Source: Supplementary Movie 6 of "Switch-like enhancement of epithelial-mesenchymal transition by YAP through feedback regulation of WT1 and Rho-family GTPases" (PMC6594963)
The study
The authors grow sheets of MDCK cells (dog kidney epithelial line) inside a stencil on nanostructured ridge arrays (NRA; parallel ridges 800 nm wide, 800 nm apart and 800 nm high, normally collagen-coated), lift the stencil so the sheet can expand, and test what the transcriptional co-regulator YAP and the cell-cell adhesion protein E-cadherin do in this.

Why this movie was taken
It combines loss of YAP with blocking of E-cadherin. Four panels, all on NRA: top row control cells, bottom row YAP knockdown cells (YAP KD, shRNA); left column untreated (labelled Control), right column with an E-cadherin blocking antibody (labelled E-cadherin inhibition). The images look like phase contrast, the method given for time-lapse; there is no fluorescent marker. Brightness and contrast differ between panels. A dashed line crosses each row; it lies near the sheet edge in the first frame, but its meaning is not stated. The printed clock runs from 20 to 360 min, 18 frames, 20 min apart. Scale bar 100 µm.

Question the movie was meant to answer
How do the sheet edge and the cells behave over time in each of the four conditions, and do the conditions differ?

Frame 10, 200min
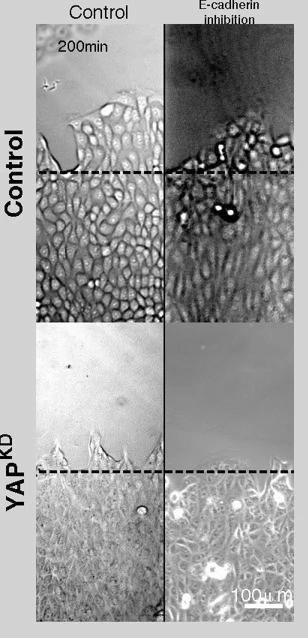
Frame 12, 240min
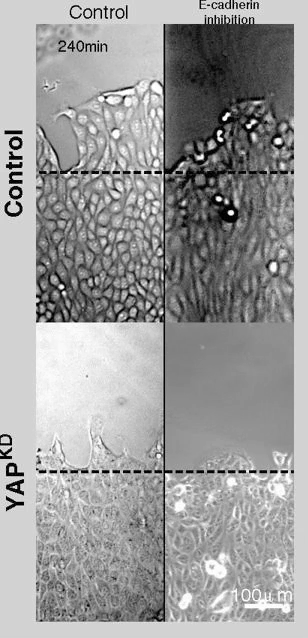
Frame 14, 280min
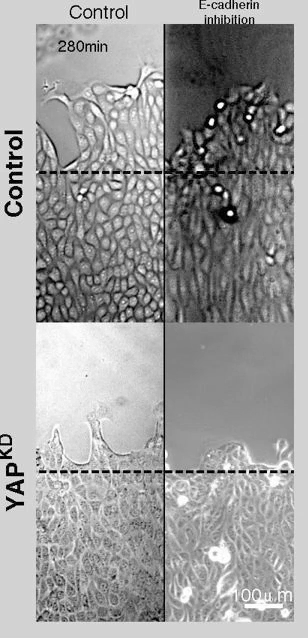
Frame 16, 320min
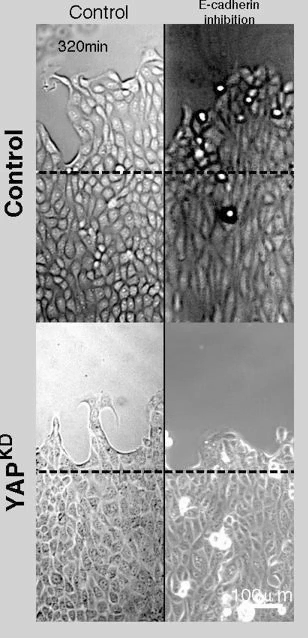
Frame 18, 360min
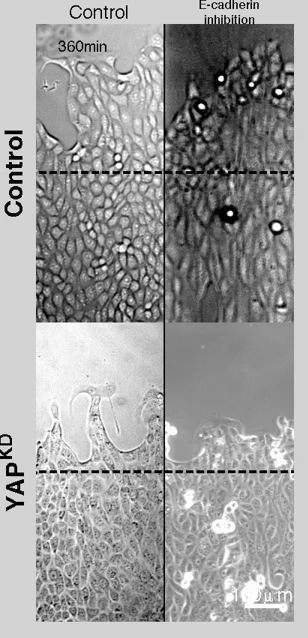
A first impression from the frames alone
Doubly treated bulk switches late from standstill to near-rigid forward translation. Seen: the large bright clump deep in the sheet hardly moves from 20 to about 240 min. It then moves toward the free edge in every later frame, by roughly 100 µm by 360 min (about 0.8-0.9 µm/min by eye). The dome advances by a similar amount over the same period, so the distance between front and clump changes little. The notes followed only the edge and called this sheet the weakest. Deep motion shows that a delayed onset, rather than low final speed, explains much of its short reach. Inference: after hours of stalled or withdrawing edge, cells over more than 200 µm start to move together despite YAP loss and E-cadherin block. This could follow recovered contacts, antibody loss, or release of a contractile edge. Little stretch between clump and front argues against front cells simply leaving the bulk behind.

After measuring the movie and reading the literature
Stalled double-treated cell sheet starts late, front first
In the one sheet filmed, kidney cells lacking YAP and treated with an E-cadherin-blocking antibody stood still or slipped back slightly for about two and a half hours; forward movement then appeared first near the edge and last about 300 µm behind it, roughly 100 minutes later, after which the whole strip moved forward together.

First, what could not be tested. The doubly treated condition exists in one panel of one movie, so there is no replicate, and nothing in the movie reports junctions, antibody, force or YAP. The cause of the wait is unknown.

What is seen: the clump slips back about 28 µm, rests until about 240 min, then advances about 110 µm by 360 min, forward in 6 of 6 intervals. A fixed speck rules out vertical drift. Cells around the clump move at nearly its speed, so it rides on the sheet; from 200 min the front-clump gap stays at 269-289 µm. The reader's observation stands.

The sheet does not switch on all at once. Movement passes 0.25 µm/min at about 149 min near the edge and 245 min at 310-350 µm, in order in 8 of 8 depth bands. Two of three side-by-side strips show the order; the left one does not. Afterwards the strip moves at 0.78 µm/min, 99% of vectors forward, the rear slightly faster.

Onset from front to back is ordinary: 3 of 3 untreated control sheets show it and published work describes it. The unusual parts are the wait and the speed that follows. Fast motion deep in the sheet, near 1 µm/min, appears only in Movie 6's two antibody panels, and in neither Movie 7 antibody panel. Control cells with antibody start at about 30-75 min. YAP knockdown alone starts late but weakly in Movie 5 and shows no comparable start in Movie 6. Delay may therefore belong partly to YAP loss, but one of two sheets cannot settle this.

The paper plots six-hour mean speed against distance and cites the movie for a partial rescue; I found no description of the delay in the text or supplement passages searched. In this sheet, net forward speed over the movie falls from 22.5 µm/h near the edge to 11.6 deep, whereas after each band's own onset it is 37.7 near the edge and 46.2 deep. The fall comes from starting later. My net values lie near the plotted curve, but my path speeds are higher and flatter, so I do not claim that this explains the figure.

I rate it a new case of a known kind. Its use is a caution for this sheet: averaging over a fixed window can make a late start look like low speed.

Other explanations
1. Release from antibody block as trigger, 0.15. For: hours-long delay, coherent late motion. Against: control+antibody starts at about 30-75 min; M5 YAP KD without antibody also starts late; in Fig. 2f antibody raises speed, so its loss should slow the sheet. Needs staining; cannot be run.

2. Release of a contractile, retracting edge as trigger, 0.3. For: net backward motion before onset in all 8 bands (-0.9 to -8.8 µm/h); edge notch early. Against: M6 KD, M5 KD and M7 Ctrl also slip back early without a fast burst. Needs force measurement; cannot be run.

3. Slow recovery from stencil removal, handling or temperature, 0.3. Panels differ in optics and were evidently recorded separately. Needs replicate sheets; cannot be run.

4. Slower start from YAP loss itself, 0.25. For: M5 KD. Against: M6 KD shows no comparable start.

5. Stage drift: below 0.02.

6. Loose clump sliding on a still sheet: below 0.02.

7. PIV aliasing: below 0.05; 3673 of 3987 vectors pass the forward-backward check, clumps tracked separately agree, and the method reads near zero in YAP KD+ITX3.

Probabilities 1-4 concern the trigger, which remains unknown; 5-7 concern whether the motion is real.

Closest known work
PMC7235313 (opened, passages), nearest: says migration onset is delayed deep in the bulk and can appear as a polarity wave moving backward; models adhesion and contractility. Differs: computational, no YAP or E-cadherin perturbation.

PMC5990758 (opened, passages): MDCK velocity waves propagate backward at about 10 µm/min. Differs: repeated waves in an already moving sheet; here one late start at about 2.7 µm/min.

PMC4109844 (opened, passages): backward waves of acceleration, directionality and coordination in DA3 and MDCK, amplified by HGF/SF. Differs: growth factor, not YAP loss plus antibody.

PMC5379206 (search opening only): HGF in expanding MDCK islands; not opened.

PMC6594963 (source, opened): time averages only.

Left as new: the length of the wait and the fast coherent phase after it in a YAP KD+antibody sheet, n = 1. Seven searches (21, 22, 28, 29, 30, 34, 35) found no such case; they cover titles and abstracts in open PubMed Central only.

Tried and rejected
Stage drift and clump sliding: rejected. Simultaneous bulk switch: rejected for the width average, though the left strip is unordered. Strict rigidity: rejected.
Withdrawn from my first version: 'faster than any other panel measured' holds only for 280-360 min in the ten panels scored; control+antibody peaks as high or higher earlier. 'Late start absent in YAP KD alone' was too strong: M5 KD starts late, weakly. Close agreement with Fig. 2f holds for net speed only.
General effect of antibody: 0 of 2 Movie 7 antibody panels show the fast phase.
A check failed on file format and was rerun as 19; the strip test in a check stopped on an error and was rerun as 39. Dome tracking before frame 10 was unusable.

